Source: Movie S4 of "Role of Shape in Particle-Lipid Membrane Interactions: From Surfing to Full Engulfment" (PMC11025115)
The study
The authors mix giant unilamellar vesicles (DOPC lipid; no living cells) with micrometre-sized SU-8 polymer rods and film how single rods interact with the membrane. They vary rod shape, rod orientation, membrane tension and adhesive strength. Attraction between rod and membrane is induced by a non-adsorbing polymer, polyacrylamide (PAM), acting as a depletant.

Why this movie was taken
It compares rods that start with different orientations on the membrane. The related text describes vesicles of intermediate tension (order 10^-7 N/m) and 0.66–0.75 wt % PAM; the exact values for each panel are not stated. Two panels sit side by side, each with its own clock in seconds starting at 0 and running at a different rate. The left rod appears to start end-on and the right one side-on (judged from the frames). A small fraction of the lipid is rhodamine-labelled, so the membrane is bright; the rods are not fluorescent. BR + FL means bright field plus fluorescence, FL fluorescence only. Inverted microscope, 60× objective. Scale bars 10 µm.

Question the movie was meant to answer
What happens over time to the position and orientation of each rod relative to the membrane, and does it differ between the two panels?

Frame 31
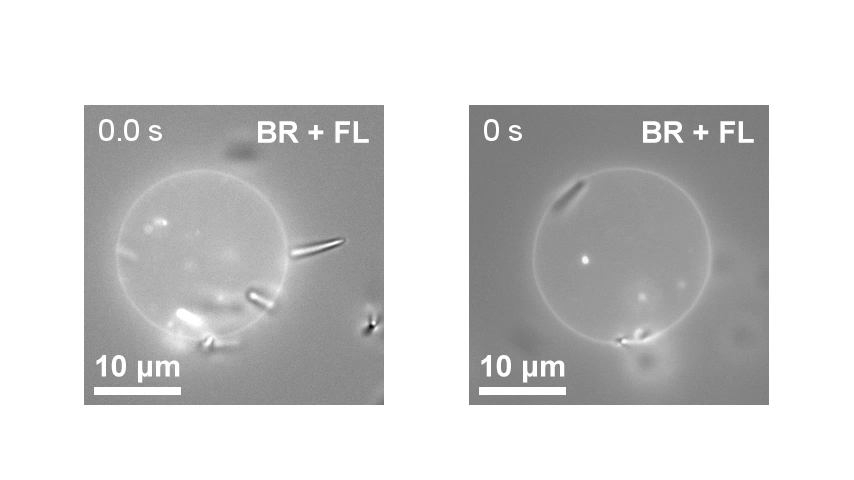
Each vesicle holds a rod at its outer surface at the start of a contest between adhesion and membrane deformation. The DOPC bilayer is a fluid sheet that resists bending and is held under tension. PAM cannot enter the narrow gap between rod and membrane, so its osmotic pressure pushes the two together, and energy is gained for every bit of rod surface the membrane covers. Covering it costs bending, greatest at tips and edges, and draws membrane area against tension. With a typical DOPC bending rigidity, this tension gives a bending-tension length near 1 µm, the scale of the rods' width, so both costs should matter. The experiment asks whether starting orientation sets the path: a rod could stay put, rotate, or be wrapped and drawn inward.

In the left panel, a rod about 6 µm long meets the membrane by one tip, nearly perpendicular, with its shaft outside. In the right panel, a rod lies along the membrane, perhaps already slightly indenting it, though focus could give that impression. Both vesicles, about 20 µm across, look round, consistent with taut membranes. Other rods cross or overlie the left vesicle; some may already be wrapped, but bright-field contrast prevents judging this from brightness.

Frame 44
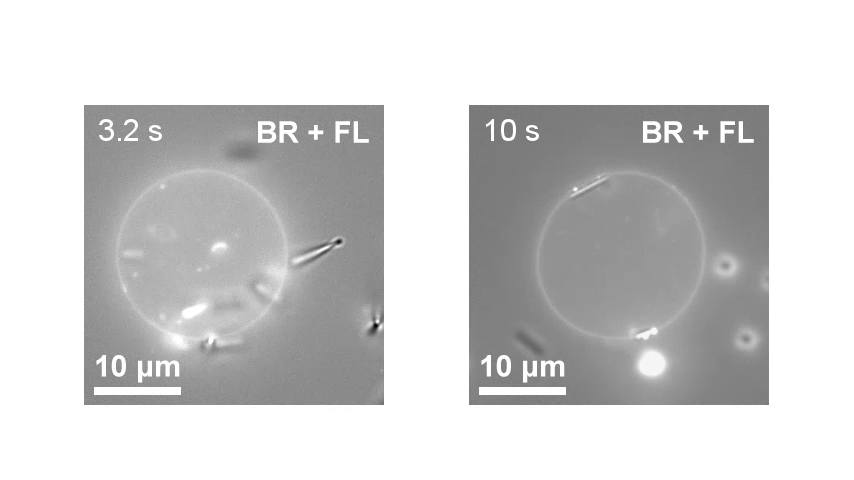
Neither rod has changed its basic state: the left one is still held at its tip and the right one still lies along the membrane, while both move within those constraints. The left rod's shaft stays outside the vesicle but pivots by roughly 10° about its contact, probably from Brownian motion. A small contact patch would anchor the tip without fixing the angle. No gradual inward advance is visible over 3.2 s, so any further wrapping is either slow or not yet favourable.

The right rod shifts about 2 µm along the vesicle contour yet stays parallel to it, as expected for a rod that adheres along its side to a fluid membrane. In sharper focus, it forms a straight chord just inside the rounded outline, which supports the earlier suggestion of shallow indentation. Its sudden brightening, and the vesicle's slightly smaller outline, coincide with refocusing between 4 and 7 s, so neither shows wrapping or volume loss.

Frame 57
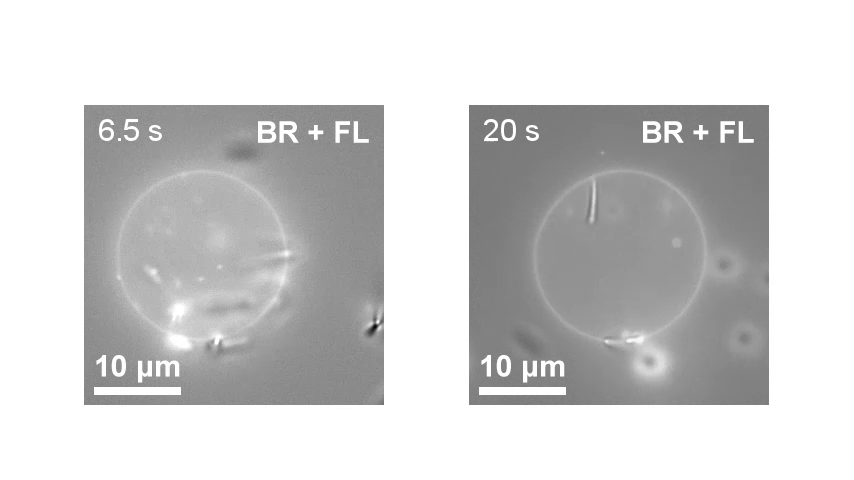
Both rods break their earlier stalemate and move inward, ending inside with one end still at the membrane. The left rod goes in tip-first: its tip is only just inside the contour at 3.8 s, yet about 70% of the shaft lies inside by 4.2 s. As it plunges it swings from nearly 30° off the membrane normal to almost exactly along it, as expected if the membrane closes evenly round the shaft. The rest follows more slowly until only the rear end remains near the contour at 6.5 s, while the inner shaft blurs, probably tilting out of focus. A wait followed by a rush suggests a barrier at the tip; along a uniform shaft, each added length costs roughly the same and can be covered steadily.

The right rod first reorients. Between 10 and 12 s it turns by roughly 50°, one end swinging about 4 µm inward while the other stays at the membrane, so turning and entry are one step. Through 20 s it only pivots about that end, staying oblique, 20–40° off the radius. Probably one end became wrapped more deeply, tipping the rod.

Both vesicles stay round, favouring wrapping by intact bilayer over piercing, though the membrane coat on the rods cannot be resolved here.

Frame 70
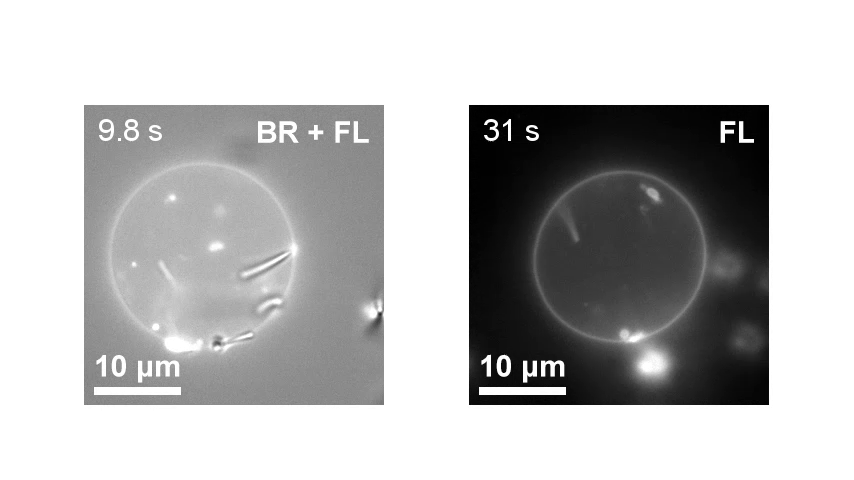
Both rods now sit in a stable internalised state, still held at the membrane by their rear ends, and the right panel gives the first direct evidence of a lipid coat. With bright-field illumination removed by 30–31 s, the non-fluorescent right rod still appears as a rhodamine-bright line extending inward. Bilayer therefore lines the visible shaft, strongly favouring wrapping over piercing. At 30 s the line is about equally bright from its inner tip to the contour, so the coat probably covers the whole shaft. At 31 s it broadens and dims toward the contour without vanishing, as expected for an outer end tilted out of focus. The neck itself is not resolved.

The right rod's outer end travels roughly 5 µm along the contour over 11 s while the shaft keeps pointing inward, obliquely to the radius. A fluid bilayer would allow such an attachment to slide; diffusion and flow cannot be separated here.

The left rod comes into focus near 8.8 s, confirming that essentially all of it lies inside, with its rear end at a bright spot on the contour. The vesicle outline widens by about 9% in the same refocusing, so this is not swelling. Its coat is untested without fluorescence alone. Neither rod detaches, probably because pinching off the neck requires costly membrane fission.

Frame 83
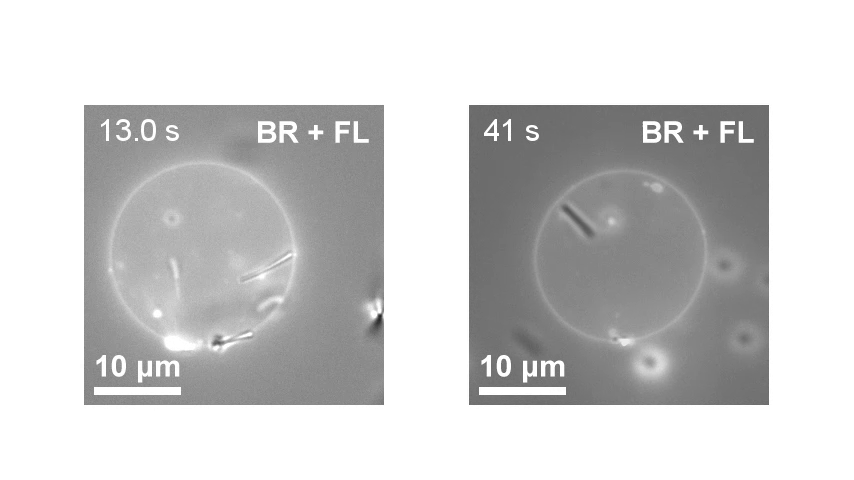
Both rods remain internalised and tethered, so the two starting orientations have converged on the same end state, and further evidence supports near-complete wrapping of the right rod. At 33–34 s its rhodamine-labelled coat is in focus as a continuous line about 5 µm long, running from the inner tip until it joins the contour. This matches the rod's length in bright field, so bilayer covers essentially the whole rod and stays continuous with the vesicle in this view. The neck itself is still unresolved.

Each rod now swings about its outer end. The right rod appears foreshortened at 36 s, probably tilted out of focus, then turns by roughly 30° between 40 and 41 s. The left rod wobbles over about 20° and returns near its starting angle. Its rear end also slides off the bright spot on the contour, which stays behind, so that spot is probably a separate lipid particle rather than the attachment. A narrow, flexible membrane neck would permit such swings, probably thermal or flow-driven, while preventing escape. Neither rod is expelled or detaches, and both vesicles stay round, so wrapping appears stable over these seconds.

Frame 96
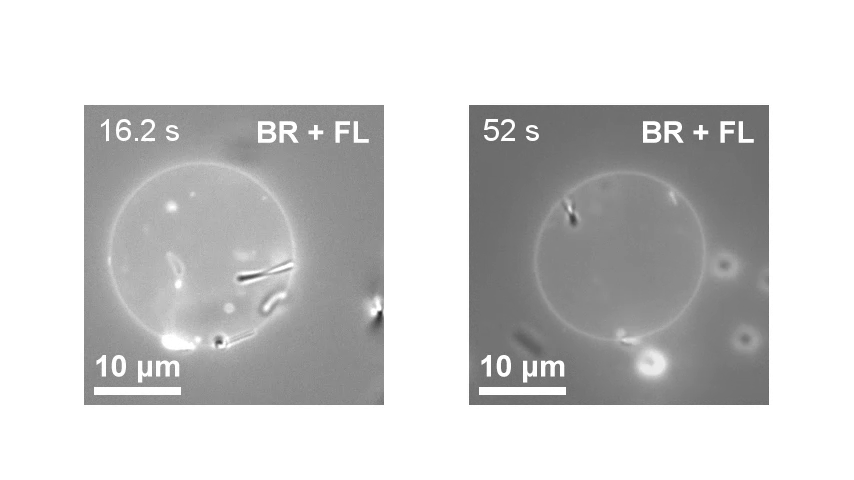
Both rods remain internalised and tethered, and their continued swinging shows that the attachment holds the outer end but barely fixes the shaft's direction. The right rod turns by about 55° between 41 and 47 s, swings most of the way back by 50 s, then turns again, while its outer end stays close to the contour. The left rod swings more modestly, by about 15° up to 15.8 s before partly returning, and its rear end shifts only about 1 µm along the membrane.

These reversals argue against steady rotation toward a preferred angle and fit a compliant membrane neck that resists rotation weakly. Brownian rotation of a micrometre-sized rod is probably the main driver, though weak flow could contribute to the larger swing. The right rod also looks shorter at 52 s, with contrast changing along its shaft, so it is probably tilting out of the focal plane rather than moving back outward.

Neither rod unwraps or breaks free, so this interval extends the stable end state without adding a new step.

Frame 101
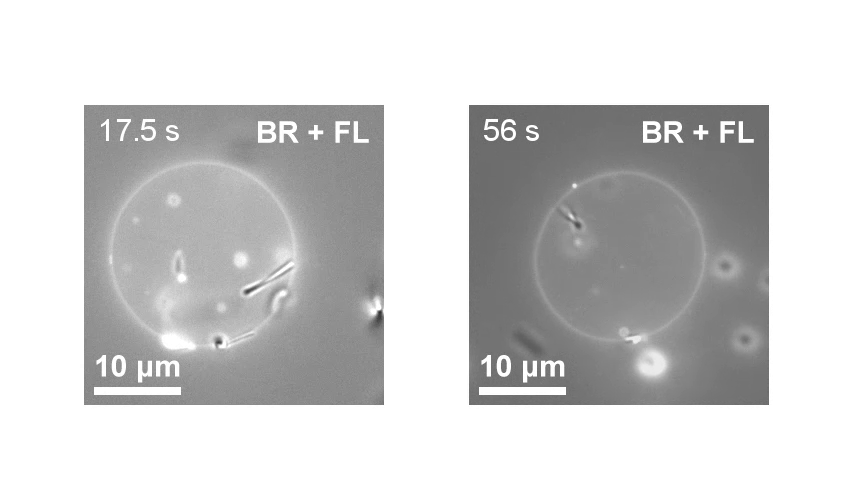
Both rods stay internalised and tethered, so neither starting orientation has led to release or unwrapping by 17.5 s on the left or 56 s on the right. The left rod swings about 15° around its rear end, mostly by 16.8 s, then holds that angle. Its rear end stays on the contour and its visible length is unchanged, as expected for pivoting at a compliant neck rather than further wrapping.

The right rod turns by about 20° up to 53 s, then reverses by roughly 40° by 56 s, while its outer end shifts only slightly along the membrane. It still looks shorter than its earlier 5 µm, so it probably remains tilted out of focus. A small lipid particle passes its inner tip between 54 and 56 s, but the tip does not follow it. That offers no support for a shared flow driving the swing, though the particle may lie at another depth; Brownian rotation remains the likelier cause.

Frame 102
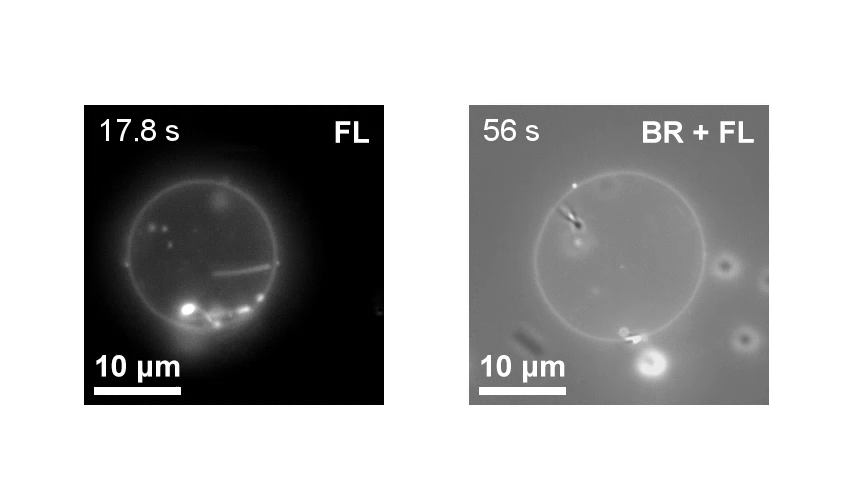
The left rod is now shown to carry a lipid coat too, so the end-on and side-on starts converge on the same wrapped state. With bright field off at 17.8 s, the non-fluorescent rod appears as a continuous rhodamine-bright line about 6.5 µm long, matching its bright-field length. Bilayer must therefore follow nearly the whole shaft. This is what tip-first wrapping predicts, whereas a rod that had pierced the membrane should be largely dark inside.

The coat's outer end stops roughly 0.5 µm short of the contour, with only a shallow dip in signal between them. A thin neck probably bridges this dimmer gap, but it is not resolved, so detachment cannot be strictly excluded. The rod lies about 25° from its previous angle, consistent with continued pivoting. The vesicle's outline is roughly 20% narrower and nearby lipid particles have changed position, which points to a different focal plane, perhaps after an unrecorded pause, rather than rapid deflation.

The right panel is held at 56 s and adds nothing new.

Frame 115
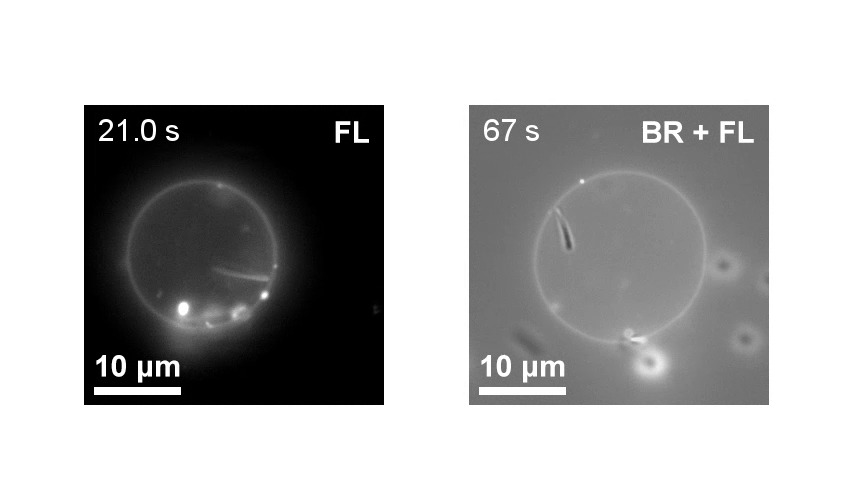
Both rods remain wrapped and held near the membrane, now swinging back and forth without unwrapping, and the left rod's coat now meets the contour. Its rhodamine-labelled coat stays continuous as the rod turns about 15° between 20.0 and 20.5 s, after similar reversals, and during this turn the dim gap at its outer end disappears in projection. A rod still joined by a short neck would close such a gap now and then as it tilts, so this favours a tether over release, though no neck is resolved. The outer end also slides over 1 µm along the contour. A bright spot on the contour nearby moves independently, sometimes the opposite way, so it is probably a separate lipid particle.

The right rod regains its apparent length. It looks 3–4 µm long through most of 60–65 s but about 5 µm at 58 and 67 s, while its outer end stays close to the contour. This supports the earlier reading of tilt out of the focal plane rather than retreat. Its direction swings by about 45° to 62 s, back by 64 s, then partly out again.

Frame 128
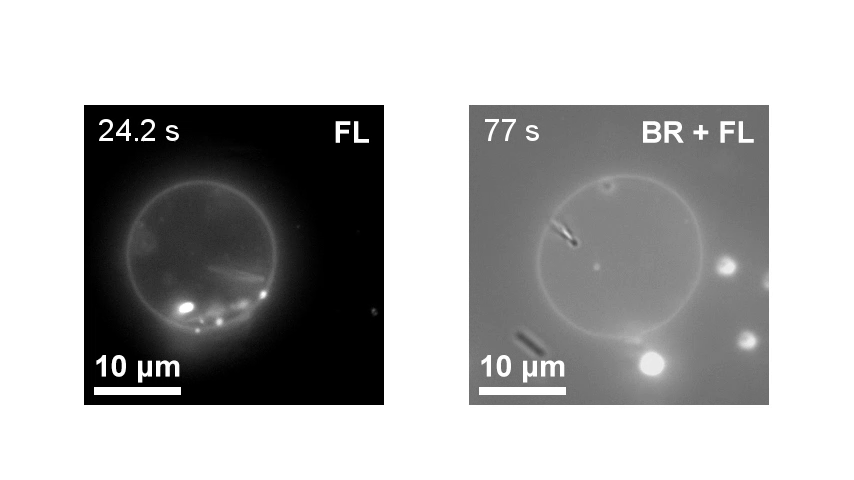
Both rods stay wrapped and held near the membrane, and their repeated reversals again fit a soft tether that permits rotation without release. The right rod swings inward by about 25° to 70 s, reverses by 40° to 74 s, then turns back by roughly 45° at 77 s. Its outer end stays near the contour, sliding about 1.5 µm along it at most. A focal shift between 70 and 72 s probably explains the slightly smaller vesicle outline and altered rod contrast, so neither indicates a change in wrapping. Its apparent length dips to about 3.5 µm at 74 s, again consistent with tilt.

The left rod swings about 20–25° and returns close to its starting angle, its coat again meeting the contour at 21.5 s. Its rhodamine-labelled coat fades and blurs after 23 s, probably through defocus, because the line persists in the same place. These coming-and-going motions favour thermal rotation over directed reorientation, though weak flow remains possible.

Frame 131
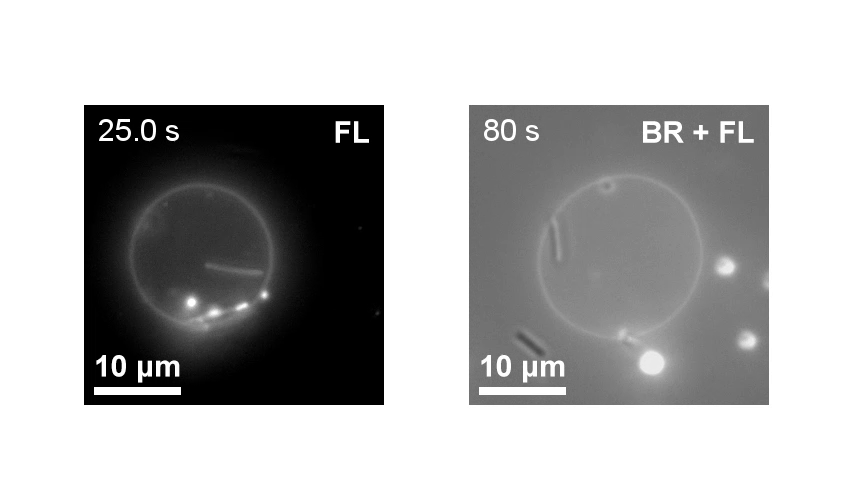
Both rods stay wrapped and held near the membrane, and the right rod swings toward the membrane without returning to its original side-on state. It turns by about 35–40° between 77 and 80 s, more than half of it in the first second, while its outer end barely moves. Its inner tip remains roughly 2 µm inside the contour, so the shaft approaches the vesicle wall obliquely rather than unwrapping back onto it. Its apparent length recovers from just under 4 to nearly 5 µm, again consistent with tilting back into the focal plane.

The left rod's rhodamine-labelled coat sharpens by 24.5 s into a continuous line about 6.5 µm long, confirming that the fading after 23 s was defocus rather than loss of bilayer. Its angle changes by only a few degrees. The outer end stops about 0.5 µm short of the contour in this focal plane, after meeting it earlier, so the varying gap probably reflects tilt. The membrane neck remains inferred rather than seen.

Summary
A fluid, tensed DOPC bilayer wraps a rod when depletion adhesion, caused by PAM being excluded from the gap, outweighs the cost of bending membrane and drawing area against tension. The left rod stays attached by its tip until 3.8 s. It then plunges, aligning with the membrane normal: about 70% is inside by 4.2 s, and all but its rear end by 6.5 s. The right rod lies along the membrane, perhaps slightly indenting it, until 10 s. It turns by roughly 50° by 12 s, which already puts it inside with one end at the contour. Fluorescence alone shows a rhodamine-labelled coat on the non-fluorescent rods, along the right one at 30–34 s and the left from 17.8 s. Wrapping by intact bilayer is therefore far likelier than piercing. Both rods then swing back and forth about their outer ends, to 25.0 and 80 s, without unwrapping. A compliant membrane neck probably tethers them, and thermal motion probably drives the swinging.

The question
Both rods move from outside the vesicle to a wrapped, inward-pointing state with one end at or near the membrane. The routes differ: the end-on rod enters tip-first along its axis (3.8–6.5 s), whereas the side-on rod enters by rotating, one end leading inward (10–12 s). After entry, neither keeps a fixed angle; the right rod is oblique to the vesicle wall at 80 s. The movie answers clearly for position and orientation, and the coats at 30–34 s (right) and 17.8–25.0 s (left) support near-complete wrapping. It answers only partly why the paths differ, since there is one rod per panel, with unstated tension and PAM concentration, and no resolved neck.

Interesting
1. The left rod waits, then most of it enters within about 0.5 s. This could mean a barrier at the tip, where curvature is highest, although earlier contact is unrecorded. In a companion movie of this study, a tip-wrapped and a side-wrapped rod both stay partly wrapped for 50 s, so these starting states can be long-lived. Confidence is moderate. Test: compare waiting times for blunt and rounded tips while varying PAM and tension, with faster imaging.

2. The right rod tips about one end instead of sinking evenly. A small difference in wrapping between its ends may grow, because deepening one end costs less than wrapping the whole side at once. Dumbbell particles starting parallel to a vesicle membrane also tilt on the way to full wrapping, probably because tilting costs less bending (PMC10214445). Confidence is low to moderate from one rod. Test: image many symmetric rods in three dimensions, and compare with rods whose ends differ in shape.

3. Neither rod is seen to break free, yet both rotate easily. A narrow neck might persist because fission is costly. The left rod's coat meets the contour at 20.0–20.5 s and otherwise ends at most about 0.5 µm short of it. Fully wrapped dumbbells also keep a small neck (PMC10214445), and in a companion movie of this study a wrapped rod moves back out within about a second when tension is raised, so its connection had persisted. Confidence is moderate, as no neck is resolved here. Test: photobleach the coat and look for lipid recovery from the vesicle, or pull the rod with optical tweezers.

